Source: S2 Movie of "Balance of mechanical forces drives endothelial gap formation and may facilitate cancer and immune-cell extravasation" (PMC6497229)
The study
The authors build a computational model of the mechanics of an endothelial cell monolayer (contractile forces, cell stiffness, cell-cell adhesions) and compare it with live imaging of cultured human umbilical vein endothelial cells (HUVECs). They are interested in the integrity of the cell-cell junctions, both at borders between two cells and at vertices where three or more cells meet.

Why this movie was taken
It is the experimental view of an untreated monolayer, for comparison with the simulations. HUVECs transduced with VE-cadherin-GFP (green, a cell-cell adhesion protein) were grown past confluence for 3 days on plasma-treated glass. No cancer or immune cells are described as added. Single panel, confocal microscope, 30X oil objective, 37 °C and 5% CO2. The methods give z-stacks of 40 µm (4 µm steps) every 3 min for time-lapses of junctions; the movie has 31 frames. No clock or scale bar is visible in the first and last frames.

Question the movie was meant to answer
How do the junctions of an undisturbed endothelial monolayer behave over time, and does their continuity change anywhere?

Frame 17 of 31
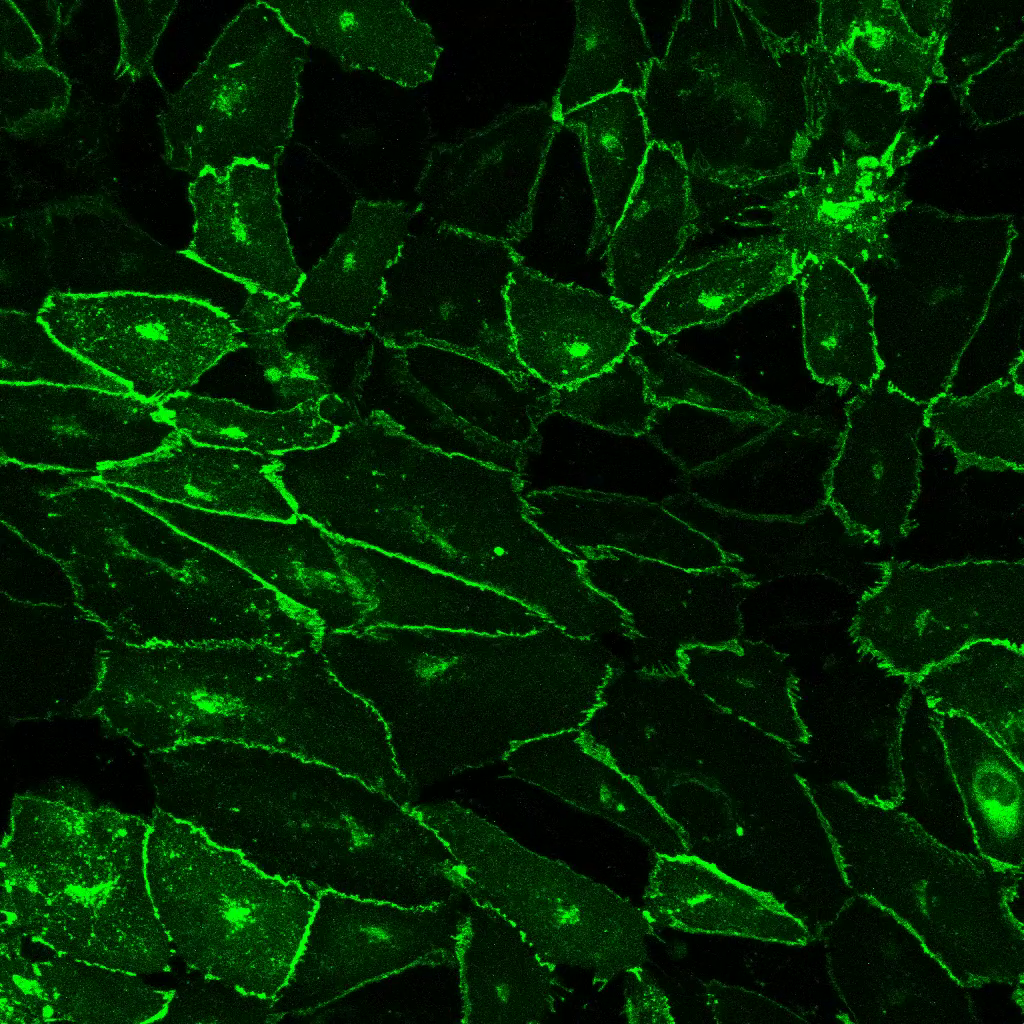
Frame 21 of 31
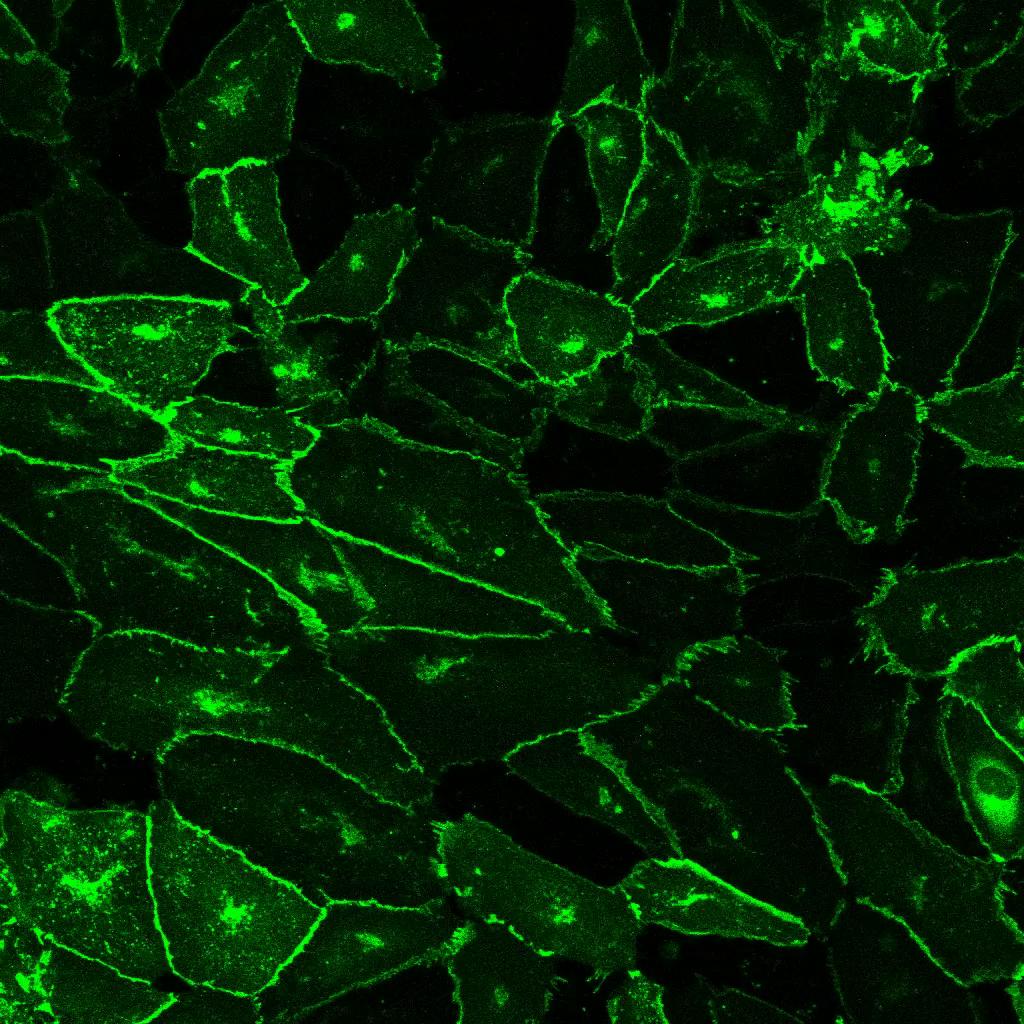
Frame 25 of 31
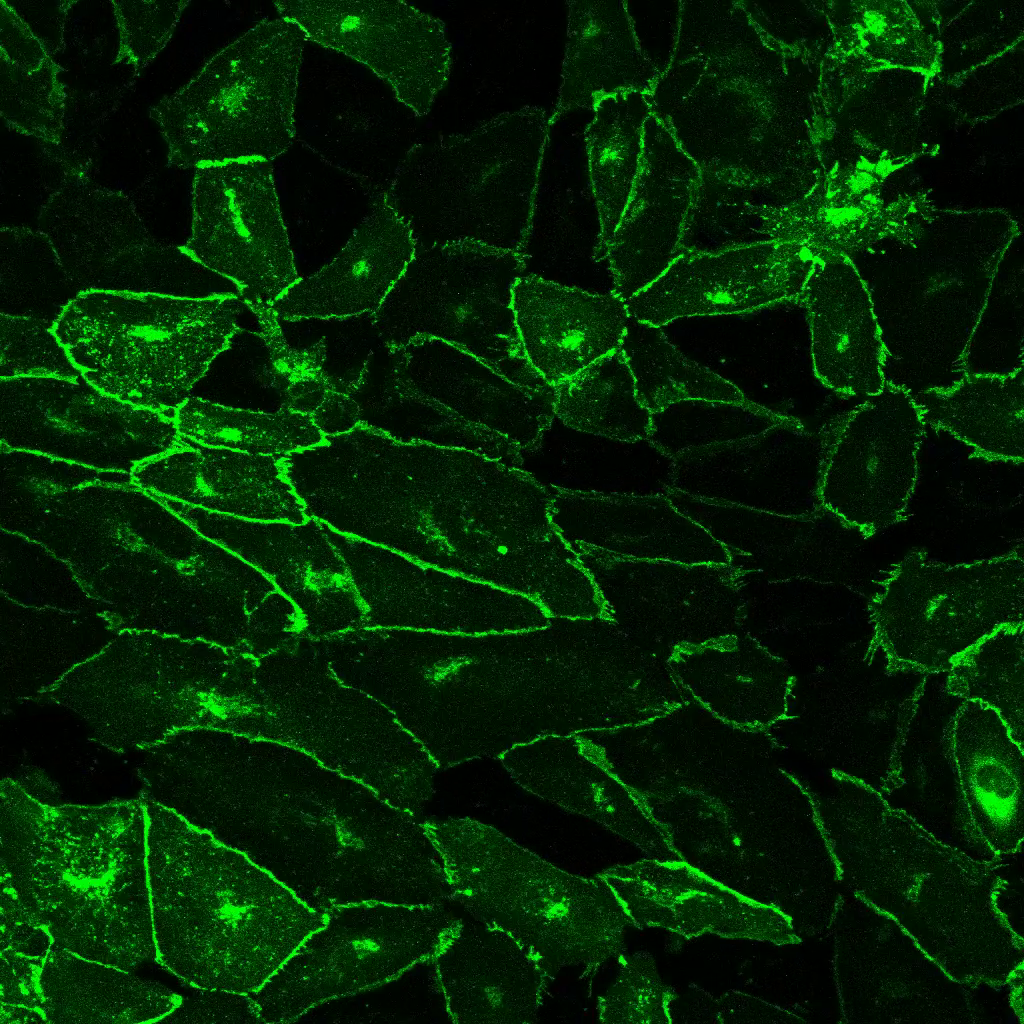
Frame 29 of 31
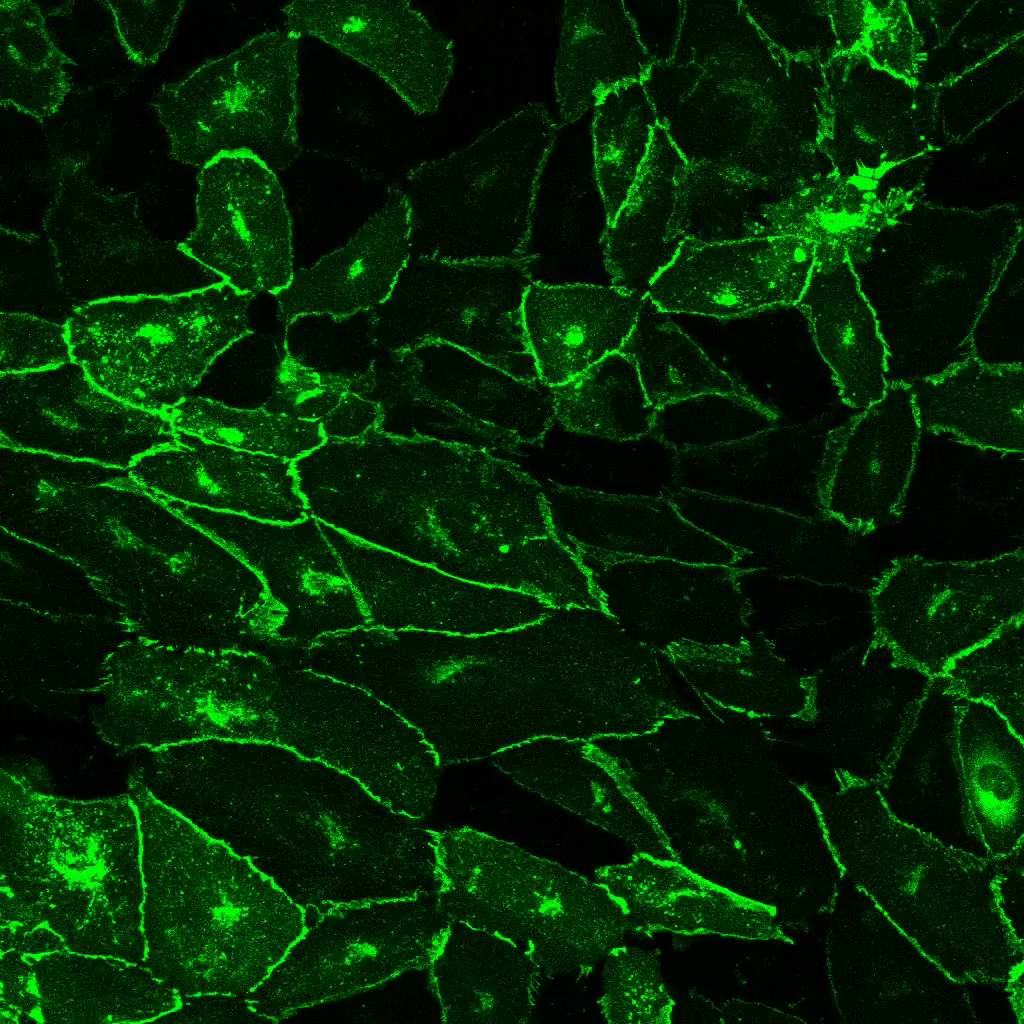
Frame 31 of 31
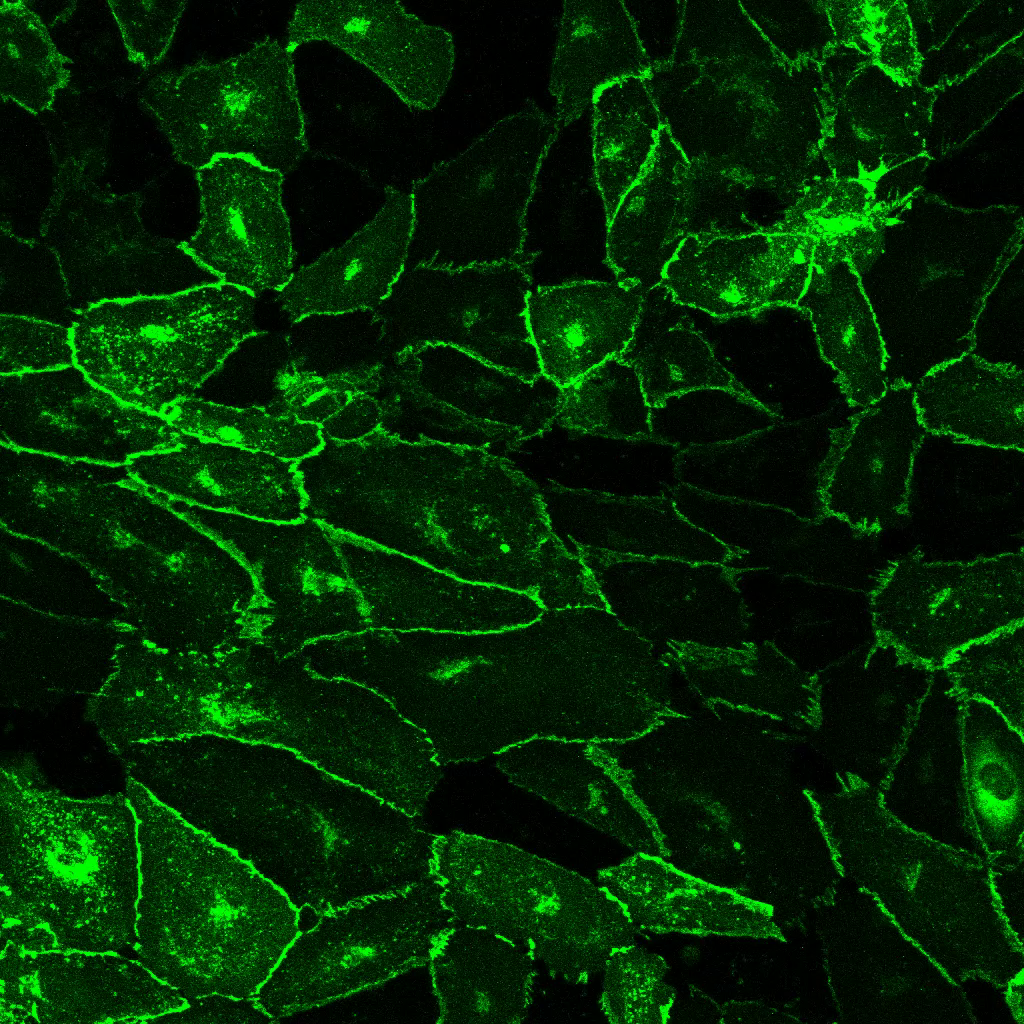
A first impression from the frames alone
The large cell splits into a bright body and a dim half with no VE-cadherin line between them. From about frame 28, the half holding the internal cluster becomes brighter and more punctate. By frame 29 it ends quite abruptly, while the dim half still reaches the intact descending border. At the same time the pointed flank withdraws, and the upper border fragments mainly along the bright part. These changes could be one event: the cell body contracts and thickens while leaving a thin sheet behind. Alternatively, a second, dim cell overlaps or underlaps this area, so the descending border no longer belongs to the cell that appears to own it. That would be loss of contact without a visible gap, which a two-dimensional cell outline would miss. The pattern is seen; the explanation is inferred.

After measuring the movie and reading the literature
A retracting endothelial cell body brightens; no split
In one large blood-vessel lining cell, the half holding the internal VE-cadherin store became brighter and more speckled as its flank pulled back, while the other half stayed unchanged; the cell's closed outline in early frames indicates one cell and not two, but why it brightened could not be tested.

What could not be tested comes first: the movie has no cell heights, actin or membrane label, so contraction, thickening and overlap stay inferences. An attempt to repeat the test in other cells failed because the outlines leaked. Everything below concerns one cell in one movie.

The first reader saw a large endothelial cell divide late into a bright, speckled half and a dim half with no VE-cadherin line between, and proposed either a contracting body leaving a thin sheet, or a hidden second cell.

The brightening is real and local. From frame 26 to 30 the area above the internal cluster rises from 34 to 45 grey levels; the dim half (27 to 26) and the cell below (22 to 22) do not change (second ROI set). Meanwhile the flank withdraws by 54 pixels.

The split is mostly not new. Its upper part exists from frame 20-21; lower down it is a gentle ramp away from the cluster. In frames 19-28 a VE-cadherin spur lies on it, beside a small bright wedge, after a vertex opened at frames 17-18. A local overlap flap or junctional lamellipodium, a known structure, fits but was not tested.

A second cell is unlikely. In frames 1-7 one closed outline encloses both halves, and the descending border is that cell's own right edge.

Why the body brightens is less clear. Brightness changes follow edge movement frame to frame (r=0.56; 0.54-0.61 normalised; 0 of 25 circular shifts match), unlike the dim half. From frame 26 to 30 body area falls 19% and integrated signal changes by only 4%. But that constancy hides a shift: bright cluster and spot pixels gain about half again, while the rest loses about a fifth. Of two retractions only the second gives a clear rise; the first gives about x1.15 after correcting a field-wide step at frame 14. The normalised level correlation is weak (0.39-0.44; 4 of 26 shifts match), and puncta do not follow the edge. So signal gathers in the retracting half, by smaller area, by redistribution or internalisation, or both. The dim half does not dim, so a thin sheet left behind has no support.

The source paper uses this movie for vertex and border gaps and does not report this event in the passages and figures examined; its model prevents overlap. The other experimental movie is too coarse. The nearest opened paper reports VE-cadherin concentration changing with cell shape at constant total, and overlap plaques; another reports VE-cadherin uptake at the trailing ends of pulled junctions. What is left is one ordinary-looking retraction in one cell, of low interest.

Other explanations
1. A second dim cell owns the descending border. For: spur and step on the upper side. Against: closed common outline in f1-7 and continuous border; lower ramp; no second cluster in the dim half. About 5-10%; needs a membrane label.

2. The upper neighbour overlaps a small wedge (flap or JAIL-like plaque, x 215-260, y 655-685). For: locally bright, bounded by the spur, appears f20-21 after the vertex opened. Against: no actin or membrane label; too small for the f29 brightening. About 50% for the upper step only; compatible with the main explanation.

3. Redistribution of VE-cadherin: growth of the internal store, or internalisation from the fragmenting border. For: bright-pixel signal x1.42-1.58 while the rest falls; puncta 7 to 14 as the border breaks. Against: no surface/internal label; the bright-pixel threshold would also pass a general rise, so growth is partly a threshold effect. About 45% as the main cause, with area concentration.

4. Focus or illumination. Neighbours are flat in f25-30; about 5% for the late event. The field-wide steps at f14 and f20 do have such a cause or an unknown one.

5. Codec: f31 sharpness only.

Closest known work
PMC5738342 (passages opened), nearest: relative junctional VE-cadherin falls as perimeter grows while total stays largely constant; JAIL overlap neighbours and leave plaques; contraction supports migration. Same: concentration changes with cell shape; overlap plaques. Differs: junctional signal and elongation, not interior signal in a retraction.
PMC7815704 (passages opened): JAIL review; same likely kind as the wedge and spur; no bright/dim step within a cell in the passages read.
PMC4947187 (passages opened): junctions displaced toward the cell that pulls away; internalisation occurs from their trailing ends. Same: unequal pulling and VE-cadherin uptake, relevant to rival 3. Differs: single junctions with pacsin2 label.
PMC6119192, PMC8110786: title and abstract opening only.
Left as new: only this one instance of one-sided interior brightening during a flank retraction; 4 searches found no report of it, which is weak evidence of absence.

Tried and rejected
- Watershed of this cell leaked; discarded.
- Propagated watershed of 10 other cells to test area against brightness: outlines visibly leaked or jumped to neighbours, and the script crashed after 5; no number used. As printed, those 5 showed no consistent negative area-brightness relation (rho -0.26 to 0.66), but outlines are invalid, so neither for nor against.
- Single-sigmoid fits unstable in many frames; only median positions in f20-28 used.
- Radial fall-off in other cells crashed and is confounded by junctions; how unusual the step is remains unknown.
- Lower-band edge (E2) has threshold failures (f4, f11, f19).
- My first version called the integrated signal close to conserved as support for concentration; splitting it weakened this and the probability was lowered.

